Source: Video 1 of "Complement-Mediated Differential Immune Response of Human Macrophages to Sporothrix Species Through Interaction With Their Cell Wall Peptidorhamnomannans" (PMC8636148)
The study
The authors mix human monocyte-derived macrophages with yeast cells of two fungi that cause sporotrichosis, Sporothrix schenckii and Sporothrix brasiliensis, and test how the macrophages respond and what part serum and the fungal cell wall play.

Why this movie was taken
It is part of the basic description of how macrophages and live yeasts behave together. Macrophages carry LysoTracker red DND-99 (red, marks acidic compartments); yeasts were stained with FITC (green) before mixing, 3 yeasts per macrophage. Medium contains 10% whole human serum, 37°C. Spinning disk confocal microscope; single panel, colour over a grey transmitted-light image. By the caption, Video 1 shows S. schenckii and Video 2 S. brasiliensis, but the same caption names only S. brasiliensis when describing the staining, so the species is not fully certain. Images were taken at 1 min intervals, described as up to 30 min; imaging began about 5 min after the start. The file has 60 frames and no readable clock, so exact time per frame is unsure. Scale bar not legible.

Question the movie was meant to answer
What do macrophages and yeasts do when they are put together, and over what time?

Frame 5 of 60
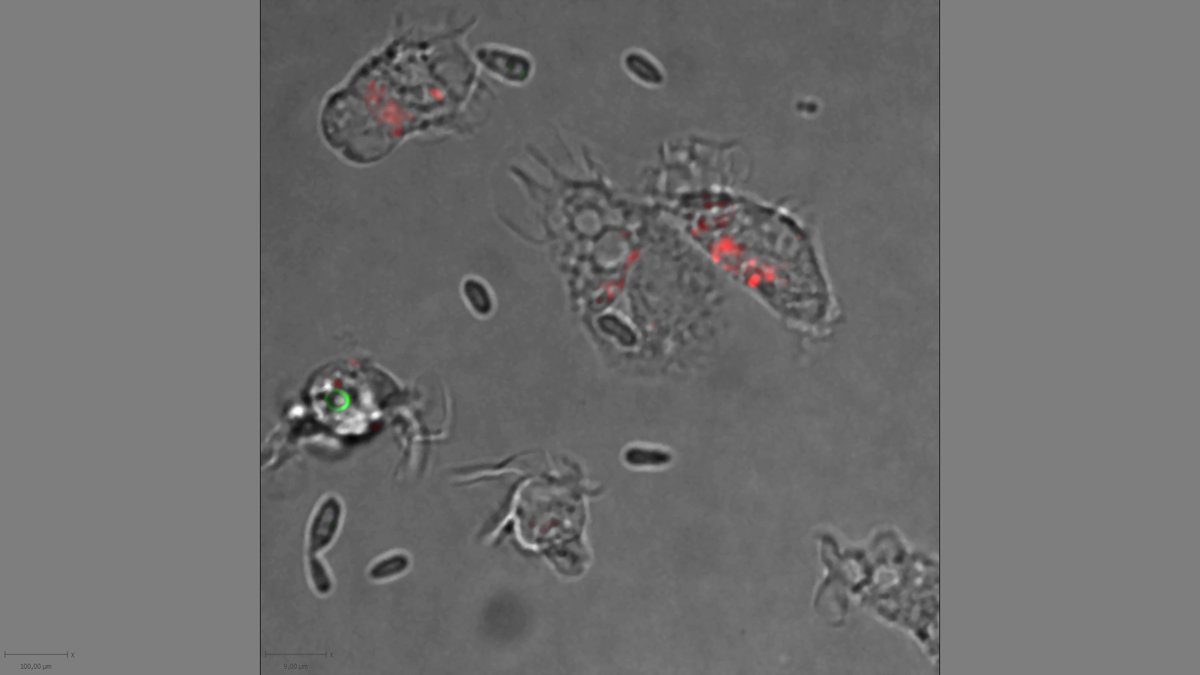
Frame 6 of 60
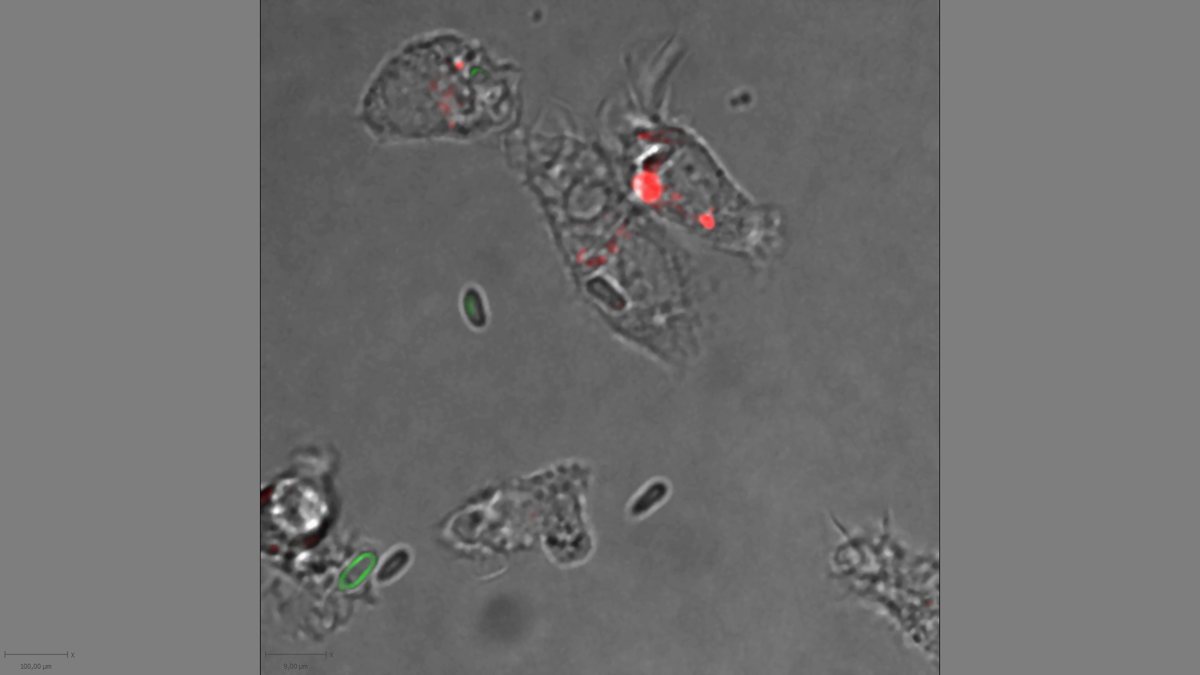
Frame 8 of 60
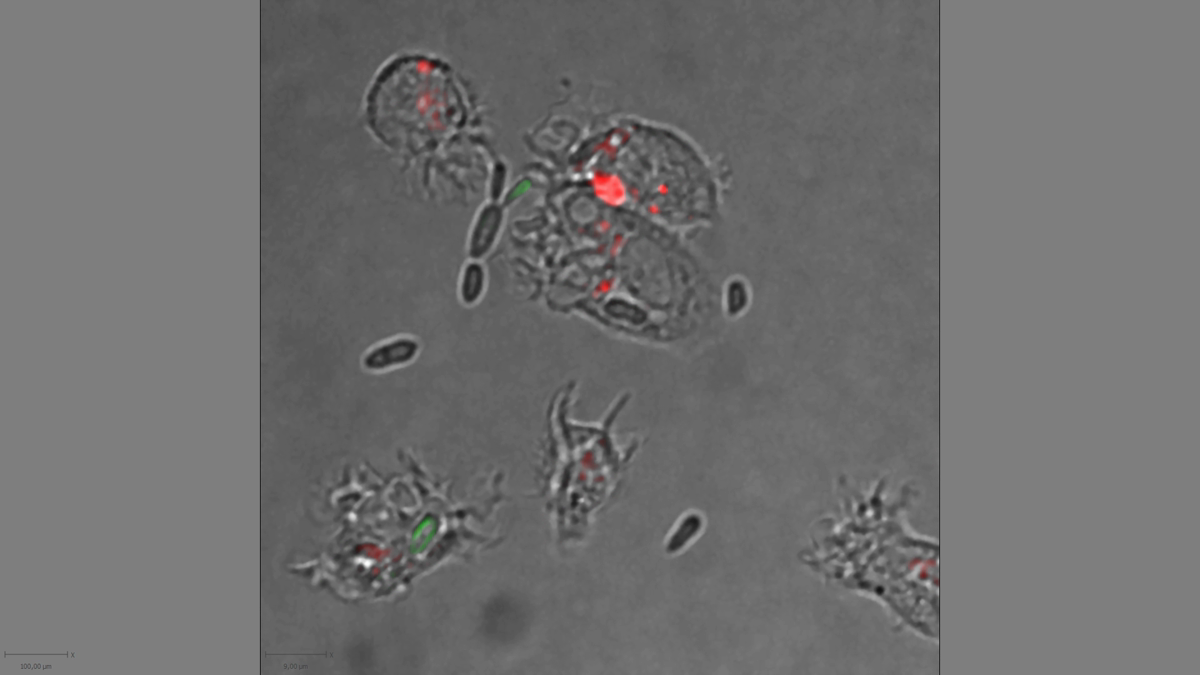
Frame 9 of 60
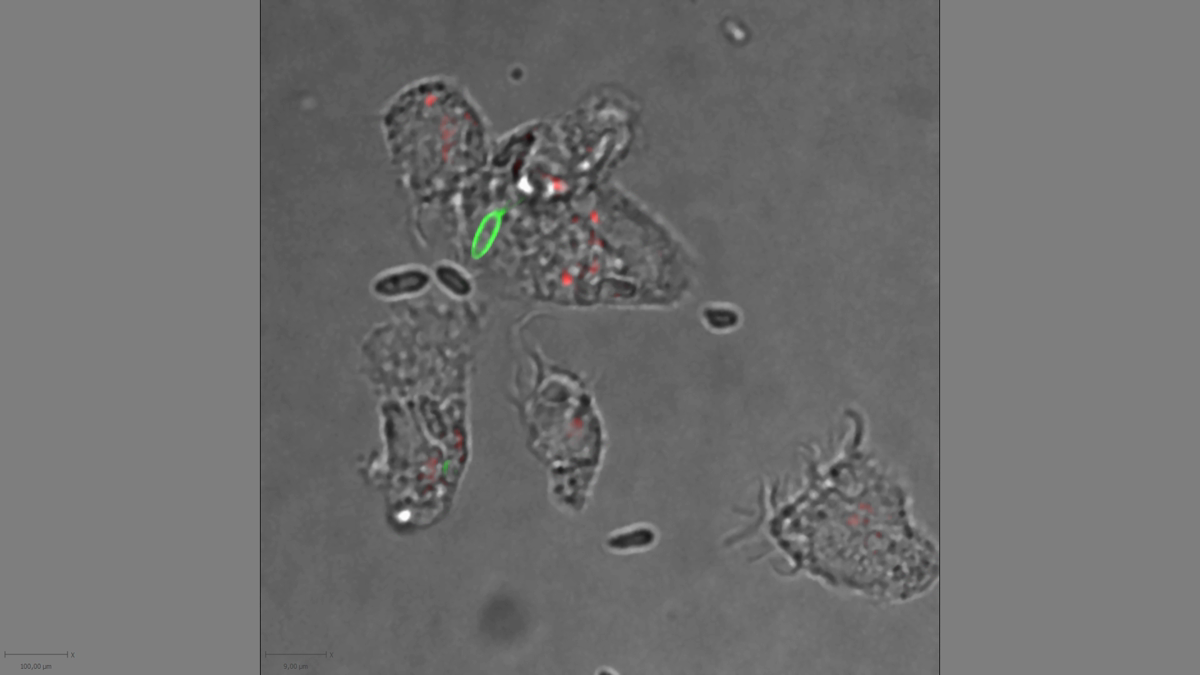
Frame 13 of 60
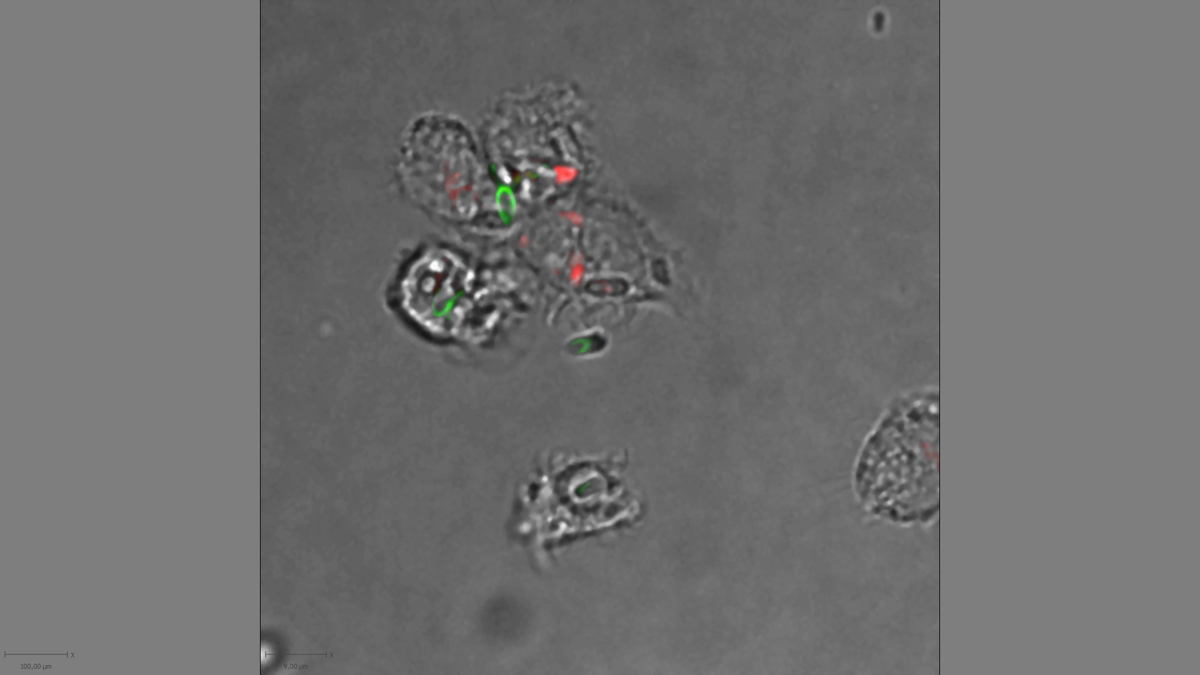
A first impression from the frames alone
Two yeasts stay at the cell periphery without a LysoTracker ring for nearly the whole movie. The central cell keeps sharply outlined yeasts (one from about frame 4, two from frame 11) with no lasting acidic ring, although other macrophages show LysoTracker lining. Its acidic spots mostly gather on the cluster-facing or central side, while the yeasts sit near the opposite margin; when lysosomes do dock (about frames 36-43) they leave again. One possible cause is that these phagosomes fail to move inward, where lysosomes usually concentrate, as well as or instead of failing to fuse. Active resistance by live yeast is another.

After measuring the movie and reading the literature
Swallowed yeasts stay unlit beside acidic compartments
In one human macrophage, two swallowed fungal cells show no lasting acidic glow around them in the imaged plane, although acidic spots come next to at least one of them and the other drifts towards the middle of the cell.

A macrophage that swallows a yeast usually turns the surrounding phagosome acidic, and LysoTracker then draws a red lining. The first reader saw two yeasts in one macrophage that never gain this lining and suggested that they stay at the margin, away from lysosomes. No pH sensor, fusion marker, z-stack, killed-yeast control or nuclear stain exists in these movies, so the cause cannot be tested.

The missing lining is seen. The larger yeast was tracked and its outline measured in 24 frames: red coverage is never above 17%, median zero, and mean red is about seven times lower than for random rods in the cell. Faint specks do touch it in some frames. The smaller yeast was judged by eye. Linings are found elsewhere: coverage 0.50-0.88 around a round body, perhaps not a yeast, in a neighbouring cell, and up to 1.00 in Video 2. The contrast inside Video 1 is weaker than the reader states, because its other yeast-filled cells show red between yeasts and no clean rings.

The position claim does not hold as stated. The larger yeast lies about halfway out (0.53), like the lysosomes (0.55), though on a different side. The smaller one moves from the edge (0.94) to 0.15-0.41 by frames 36-60 with no visible lining. Red lies within 6 pixels of the larger yeast in 13 of 24 frames; its median gap is slightly larger than random (5.5 against 3.0 pixels). Cell outlines and the smaller yeast were placed by hand.

Video 2 partly repeats this. One yeast has no red around it in four frames where its green wall is in focus, while a yeast-packed neighbour is brightly lined. In other frames it reaches 0.38, or 0.50 if its centre may shift, so partial arcs exist. Video 3 could not be scored for rings; filled-green yeasts there are red in 25% of object-frames in cell-rich areas and none in low-texture areas, but viability is unknown.

The best reading is late or incomplete maturation, varying between phagosomes and cells; this is inferred. Failed inward movement is a poor main cause for these two yeasts, although it is a sound idea in general. Active resistance and a ring outside the focal plane remain open.

The source passages and Figures 1 and 2 do not discuss acidification. The nearest paper opened reports LysoTracker-negative phagosomes with live C. glabrata in human macrophages. What is left as new is only the fungus, in very few yeasts. This is a new case of a known kind, of modest interest.

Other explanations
Percentages overlap, since cause and mechanism are not exclusive.
1. Phagosome fails to move inward (reader's lead idea), about 10% as main cause. For: yeast 1 and lysosomes lie on different sides (110 degrees), yeast 1 has a slightly larger red gap than random rods (5.5 against 3.0 px), and PMC9512794 links centripetal motion to fusion. Against: yeast 1 is no more peripheral than the lysosomes (0.53 against 0.55), 1 of 2 yeasts moved in without a visible ring, and red reaches yeast 1 in 13 of 24 frames. Nucleus unstained, so the direct test was not possible.
2. Active resistance by live yeast, about 25%, untested. For: Candida precedents; filled-green yeasts, possibly dead, turn red in Video 3 in 25% of 1,449 object-frames in cell-rich areas and 0 of 549 in low-texture areas. Against: 75% of the cell-rich ones are not red; in Video 2, 33% of 81 cell-rich but also 2 of 6 low-texture object-frames are red, so texture is a weak proxy there; object-frames are repeats of the same yeasts; other Video 2 yeasts become ringed; viability unknown.
3. Ring outside the thin optical section, about 20%. For: FITC comes and goes on free yeasts, no z-stack. Against: rings seen elsewhere in the field, lack persists over some 50 frames, Video 2 yeast in focus.
4. Yeasts on or under the cell, about 10%. For: no internalisation stain. Against: they turn with the cell and yeast 2 crosses its interior.
5. Weak dye loading in this cell, about 10%. It has clear acidic spots but looks dimmer than its neighbours.

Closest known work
Nearest: PMC4006850 (opened passages; abstract): viable C. glabrata in human monocyte-derived macrophages lies in LysoTracker-negative phagosomes while beads in co-infected cells acidify. Same host cell type and dye; different fungus, many cells counted, killed control.
PMC4324242 (opened passages): live C. albicans reduces LysoTracker Red localisation compared with dead cells; same dye and 1 min imaging; mouse cells.
PMC9589029 (opened passages): time to a LysoTracker halo varies up to 29-fold between fungi (A. fumigatus median 58 min); passages found do not study Sporothrix.
PMC9512794 (opened passages): faster centripetal phagosomes fuse and acidify faster; engineered particles; would favour the reader's idea. It also reports a few phagosomes (6 of 40) with low fusion although near the nucleus in 2D, so a central yeast without a ring is not new in kind.
PMC5719076 (opened passages): phagosome transport depends on size; beads.
PMC9302974 (opened passages): phagosomal pH is variable and modelled as bet-hedging; beads and Cryptococcus.
PMC8308788 (opened passages): Sporothrix-macrophage review; maturation described only in general terms.
Left as new: only the fungus, in 2 yeasts of one cell plus 1 yeast in Video 2. Four searches for Sporothrix returned no direct LysoTracker study; search covers titles and abstracts of open papers only.

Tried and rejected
Bleaching: unlikely, field red area rises. Repeated frames: none with zero difference; frame 26 has a shadow and was left out of the ring measures. Lysosomes strongly avoiding yeast 1: not supported, gap 5.5 px against 3.0 px, percentile 0.49. Bleed-through as the cause of yellow filled yeasts: rejected for Video 3 (0 of 549 in low-texture areas); not settled for Video 2 (2 of 6). FITC loss at frames 3-4 as a sign of acid: not usable, because green also comes and goes on free yeasts. Other yeast-filled macrophages in Video 1 (frames 38-60) as ringed controls: rejected, they show red between yeasts and no clean rings, so the reader's contrast with 'other macrophages' is weak within Video 1.

